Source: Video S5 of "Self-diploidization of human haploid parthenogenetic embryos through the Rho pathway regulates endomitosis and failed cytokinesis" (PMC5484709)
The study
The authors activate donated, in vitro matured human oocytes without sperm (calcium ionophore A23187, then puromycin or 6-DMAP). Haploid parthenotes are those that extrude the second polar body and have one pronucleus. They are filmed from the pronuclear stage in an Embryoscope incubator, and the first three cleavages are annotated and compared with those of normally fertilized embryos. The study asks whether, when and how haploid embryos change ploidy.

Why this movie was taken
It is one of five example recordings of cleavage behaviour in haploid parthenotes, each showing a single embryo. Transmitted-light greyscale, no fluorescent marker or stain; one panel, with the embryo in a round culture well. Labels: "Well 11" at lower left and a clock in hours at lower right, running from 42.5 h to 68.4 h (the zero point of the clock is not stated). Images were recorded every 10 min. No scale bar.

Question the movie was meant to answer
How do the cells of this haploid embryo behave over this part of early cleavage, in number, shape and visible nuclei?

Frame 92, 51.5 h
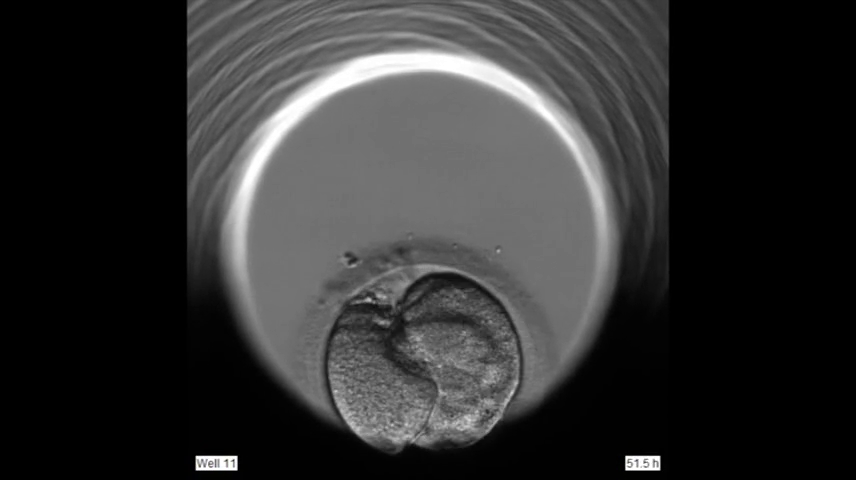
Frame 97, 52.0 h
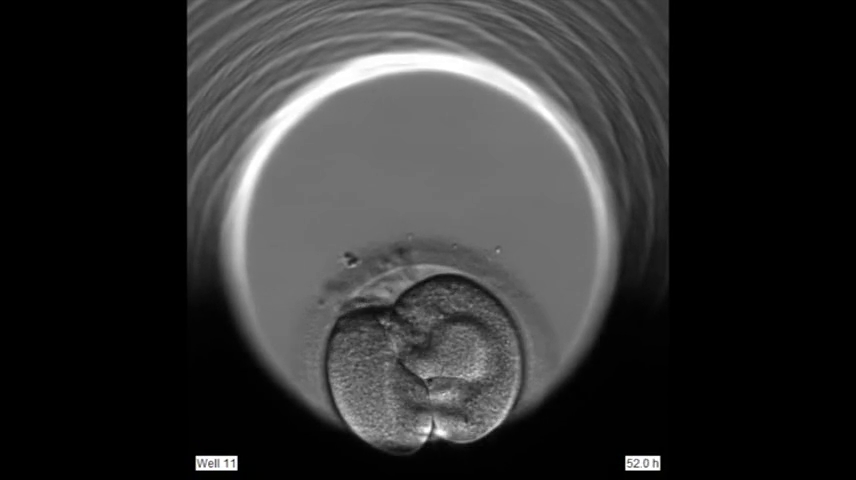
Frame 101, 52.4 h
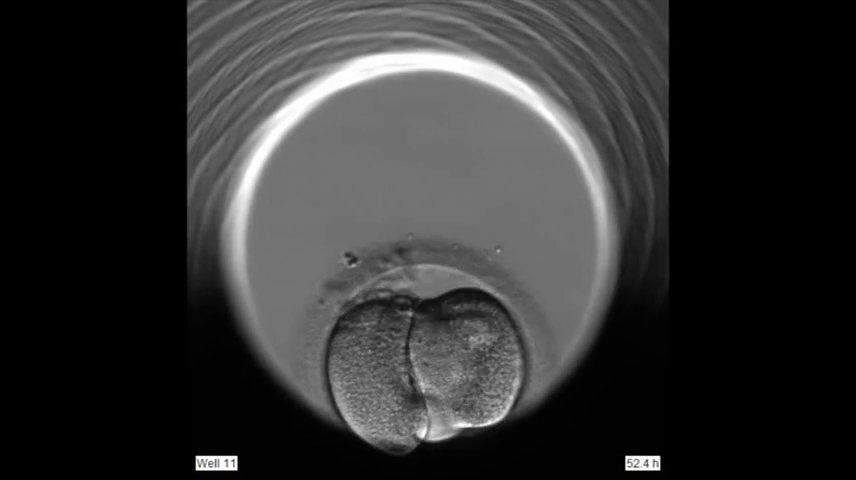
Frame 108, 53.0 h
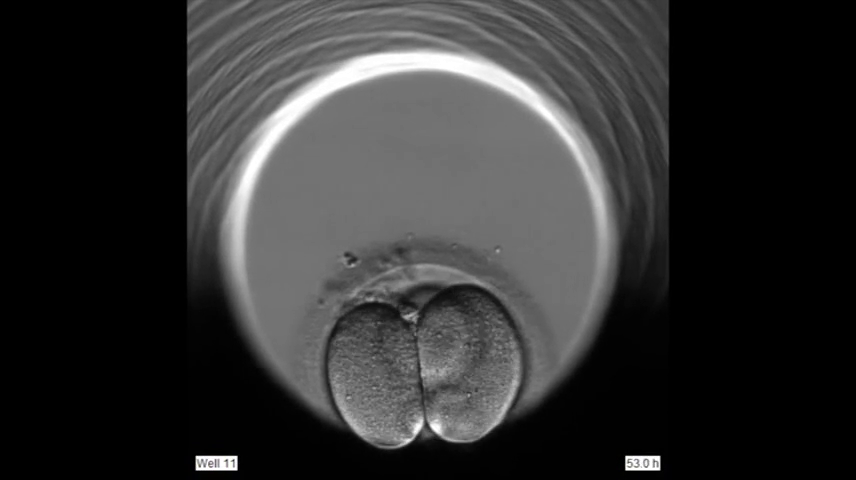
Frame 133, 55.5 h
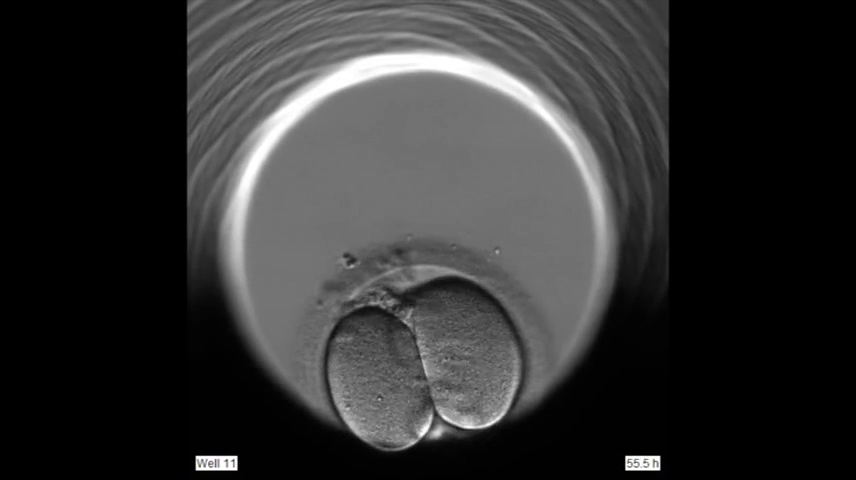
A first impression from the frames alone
The third cell is stable for over two hours, then merges within one or two recording intervals. The blurred outline and the dark crescent beside the fragments hold nearly still until about 55.2 h, then vanish by 55.5 h with little movement of the large cells. The caption names fusion, but the timing stands out: merging comes long after the contractile phase, when the cortex looks quiet. A furrow that simply failed might be expected to regress nearer to the contractions. A long-lived open bridge that suddenly widens, or true membrane fusion between sisters in interphase, would make different predictions. The trigger is unknown.

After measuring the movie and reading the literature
Two sister embryo cells separate, then suddenly rejoin
In one human embryo made without sperm, a cell that appeared by division stayed beside its apparent sister for about two and a half hours, and then its outline vanished within 10-20 minutes as the two appeared to merge.

This rests on one merging event in one embryo; none of the four other movies shows fusion. Membrane, bridge and nuclear state were not imaged, so the mechanism is untested.

The haploid embryo starts with two large cells. Each begins to divide, and both attempts are undone, but differently. In the left cell a constriction moves in between 45.9 and 46.7 h and back out by 47.5 h: gradual in, gradual out, as in a failing furrow. The failed-cytokinesis example in Video S2 looks gradual too, judged by eye.

The right cell deforms at 50.5 h, becomes violently lobed, and by 52.7 h has calmed, leaving a third round body out of focus across both large cells. It is present in 16 of 16 distinct images over 2.5 h. In the sector over the right cell its rim keeps its contrast (18.5-24.1 grey levels), then falls to 6.9, 3.7 and 1.3 in images at 55.4, 55.5 and 55.7 h. Focus on debris, well position and the left cell's edges do not change, so this is not a camera event.

The picture is less clean elsewhere. The lower rim drew in by about 8 px in the first hour and a half, and the lower and left sectors, which overlap other edges, fade over several images rather than at once. A crescent over the left cell lingers for over an hour. The first reader's 'little movement' is also wrong for the right cell: still for about an hour and a half, it lifts its lower edge 11 px and its top 6 px between 55.2 and 55.7 h. I read this as a merged cell rounding up, although both cells reshape again later without merging, and the right cell's visible area did not grow.

The best explanation is that two sister cells rejoined long after dividing. The paper says so: this embryo is its example of blastomere fusion, with the third cell at 53.7 h and two arrowed nuclei at 64.7 h, and it places fusion after a mitotic cycle. I could not confirm the nuclei in the movie. The paper gives no duration or speed. Merging 4.7-5.0 h after first deformation exceeds the 1.4-2.8 h its failed-cytokinesis embryos took from cytokinesis onset to nuclear reappearance, though that was the first division.

A bridge that stayed open and then widened, and real membrane fusion, fit equally well; simple regression is disfavoured, not excluded. Rejoining is known as reverse cleavage, and haploid mouse embryos often fail the second cleavage. Only the timing is new, and papers I could not open may hold it.

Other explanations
1. Ordinary failing furrow that regresses, about 10%. For: common in haploids; the furrow itself is not visible; the lower rim drew in by about 8 px during 52.7-54.2 h and two of three rim sectors fade over several images. Against: no depth trend in the right sector for 16 images, and the one comparable furrow in the same embryo (left cell, 1 event) moved row 422 to 386 to 424 over 45.9-47.5 h with no plateau. A wide neck held open shades into the bridge model.
2. Third cell moved out of view or focus, about 4%. For: one plane; the hand-drawn right-cell area does not grow (11.8k to 11.3k px). Against: static objects keep focus and position, the right cell reshapes at that moment, no extra cell is seen in the next 13 h.
3. A lobe or fold never separated, about 5% (overlaps with 1). For: heavy lobing at 51-52 h. Against: round outline with its own edge at the zona, stable after lobing ended.
4. Lysis, or merger with the left cell, under 1%. Against: no debris, left outline unchanged.

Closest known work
PMC5484709 (source, opened): nearest; same embryo and event, named blastomere fusion. What is left as new is only the kinetics: about 2.5 h of separation, then loss within 1-2 intervals, and the contrast with the left cell.
PMC9356443 (passages opened): reverse cleavage in fertilized human embryos, two separate cells re-fusing before the 8-cell stage; no lifetime or speed in the passages read. It cites Liu 2014 and Balakier 2000, which I did not open and which may contain such timing.
PMC12800424 (passages opened): haploid mouse embryos, cytokinesis failure from the second mitosis giving multinucleate cells; incomplete or absent furrows rather than late merging.
PMC7290713 (passages opened): electroporation-induced fusion of mouse two-cell blastomeres; true fusion is possible but here induced.

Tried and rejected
Refocus or drift: rejected. Duplicates mistaken for stability: rejected, 16 distinct images (my first draft miscounted 17). Hand-drawn right-cell area: does not grow after merging; undecided because the cells overlapped in depth. Counting nuclei by band-pass: no convincing pair. Lower and left rim sectors: contaminated by contact and overhang, and they do not show the clean step. S2 furrow regression was judged by eye only, not measured. Edge traces at 99-109 are unreliable because of lobing; the left-bottom trace has one outlier (441 at frame 114).

